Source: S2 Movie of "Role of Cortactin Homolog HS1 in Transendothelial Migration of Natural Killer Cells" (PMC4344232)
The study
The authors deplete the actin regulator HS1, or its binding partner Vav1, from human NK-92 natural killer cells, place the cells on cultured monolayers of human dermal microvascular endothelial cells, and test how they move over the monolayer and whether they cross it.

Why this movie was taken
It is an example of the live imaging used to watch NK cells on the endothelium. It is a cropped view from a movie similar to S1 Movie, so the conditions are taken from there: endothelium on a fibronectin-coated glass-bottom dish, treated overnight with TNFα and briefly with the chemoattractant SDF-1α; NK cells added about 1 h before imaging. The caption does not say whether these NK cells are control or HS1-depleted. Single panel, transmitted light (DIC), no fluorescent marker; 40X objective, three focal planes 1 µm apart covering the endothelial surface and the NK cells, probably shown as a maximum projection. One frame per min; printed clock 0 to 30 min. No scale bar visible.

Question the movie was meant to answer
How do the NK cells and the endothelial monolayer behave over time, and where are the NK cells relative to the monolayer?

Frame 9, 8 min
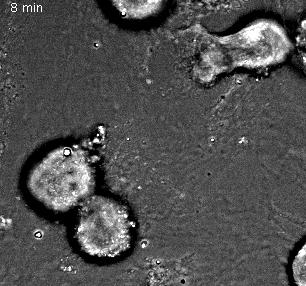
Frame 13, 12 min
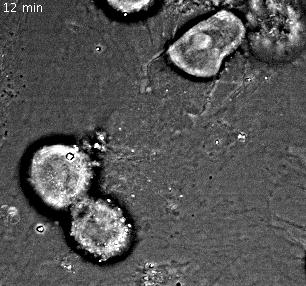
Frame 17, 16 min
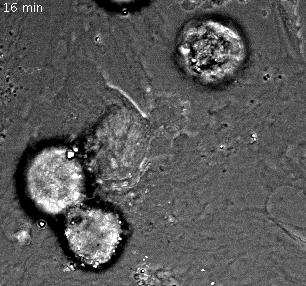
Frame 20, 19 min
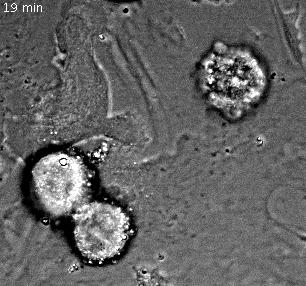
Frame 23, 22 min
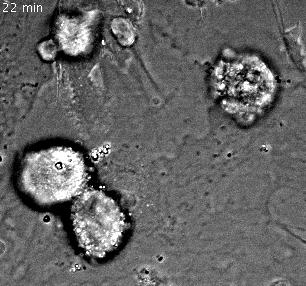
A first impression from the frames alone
A thin front is established more than a cell diameter ahead before the thick body empties. Frames: at 12-13 min the mobile cell is still a compact, refractile wedge with fine lines from its flanks, yet a faint striated patch is visible beside the pair by 13 min. One frame later the body is gone and a broad halo-free territory edged by fine lines joins the two places. Known: leukocytes can put protrusions under endothelium before the nucleus and rear follow, and T cells under endothelium lose their dark DIC rim. Inference: this cell may have a large subendothelial lamella while most of its volume is still above, then drain within about a minute. The speed and the empty gap between patch and body make it unusual. Alternatives are a separate flat cell already in place, with the thick body joining it or detaching, or shifted endothelial cytoplasm.

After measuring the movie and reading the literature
Killer cell flattens ahead before its body follows
In one natural killer cell, a thin sheet seems to spread ahead under the blood-vessel lining while the thick body is still in view, and a minute later the body is gone; this stepwise crossing is already known for T cells and monocytes.

To leave a vessel, a lymphocyte must pass its thick, nucleus-bearing body through a small hole. The first reader proposed that this NK cell sets up a thin front far ahead, separated by an empty gap, and then drains suddenly.

What cannot be tested comes first: there is no dye and the z planes were merged, so shared membrane and position above or below the endothelium are inferences.

The sequence itself is seen, in one event. At 12-13 min the cell is a compact wedge with a dark edge; at 14 min it is gone and a pale, finely outlined territory joins its old position to the touching pair. Texture ahead of it rises before the body is lost: the middle zone goes from 0.98 of baseline at 11 min to 1.46 and 1.48 at 12 and 13 min, with controls at 0.91-1.04. At 13 min the far side of the patch lies about 17 µm from the body, against a cell about 11-12 µm wide.

Three measurements go against the stronger claim. The gap is not empty (1.64-1.74 times baseline). The patch sits on old speckle and its own ratio is only 0.91 and 1.15 at 12 and 13 min. The far front barely exceeds control bins.

The best reading is ordinary stepwise crossing. The lines flanking the wedge become the border of the pale territory and meet at the body's remnant. The territory then travels, and a thick body appears at its end as it shrinks, although a new cell entering there is not excluded. S1 Movie holds one similar case: an outlined pale sheet beside a shrinking bulb until only a flat cell remains. It took about 8 min, so fast draining is 1 of 2 events, and its texture rise does not stand clear of its controls. Three more S1 crops gave no further clear case. Many S1 cells are flat with weak halos, so halo loss alone is not proof. A second flat cell near the pair remains the main rival.

The source prints this event in Fig 2B, including 12 and 14 min but not 13 min, as a crossing that leaves a 'defect', and says NK cells squeezed through and appeared below. I found no mention of the early front. Elsewhere it is known: T cells extend protrusions beneath endothelium first and lose the DIC dark edge once below, and monocytes spread a subendothelial pseudopod while the rear stays above. What is left is one NK cell as a further example, of modest interest.

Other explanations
1. A separate flat NK cell already near the pair, joined or overlapped by the mobile cell (about 13%). For: speckle there from frame 1; far patch brighter than the gap; patch ratio not above controls at frame 13. Against: no closed outline before frame 15, and that outline runs to the body's last position.
2. The body detached or slid under the granular neighbour, and the territory is moved endothelium (about 8%). For: the neighbour shifts into that place at frame 15; the authors speak of a 'defect'. Against: flank lines persist and meet the remnant; the territory moves as a unit.
3. The cell stays above and only spreads flat (about 4%). For: S1 cells can be flat with weak halos. Against: complete loss of halo, fine border lines, and the authors' own scoring.
4. Focus, drift or display artefact (<1%): other cells and particles do not change with it.

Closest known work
Nearest: PMC5810271 (opened, passages read): DIC with interference reflection of T cells on endothelium. Same: protrusions enter the subendothelial space first; cells below lose the DIC dark edge and have a larger area; 11 of 40 retracted subendothelial pseudopods. Differs: T cells, under flow, direct contact imaging; the passages read give no front-to-body distance.
PMC6051341 (opened, passages read): THP-1 monocytes with a spread subendothelial pseudopod while a non-transmigrated uropod remains; pseudopod area measured. Differs: monocyte line, flow.
PMC8167051, PMC8437435, PMC6581778 (abstracts only): neutrophils crawling beneath endothelium or under a protruding endothelial edge; lymphocyte leading-edge actin while crossing.
PMC4344232 (source, read in part): same event; early front not mentioned.
Left as new: only the NK cell type and the reach of about 17 µm in one event. My searches returned no NK-specific description, which is weak evidence.

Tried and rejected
- Empty gap: rejected; its texture is 1.64-1.74 times baseline at frames 13-14.
- Automatic front position: unreliable beyond about 75 px, control bins reach 1.74.
- Halo counting as a body measure after frame 15: contaminated by the granular neighbour.
- S1 texture as proof of the sheet: my first comparison used a control that falls as the body's dark edge leaves; with four controls the rise is not clearly separate. The S1 repeat now rests on the visible outline.
- Drift on the pair region after frame 20: unreliable because the cells move.
- A second S1 site: moving flat territory, no start seen as a thick body, not counted.
- Further S1 crops: no additional clear event.

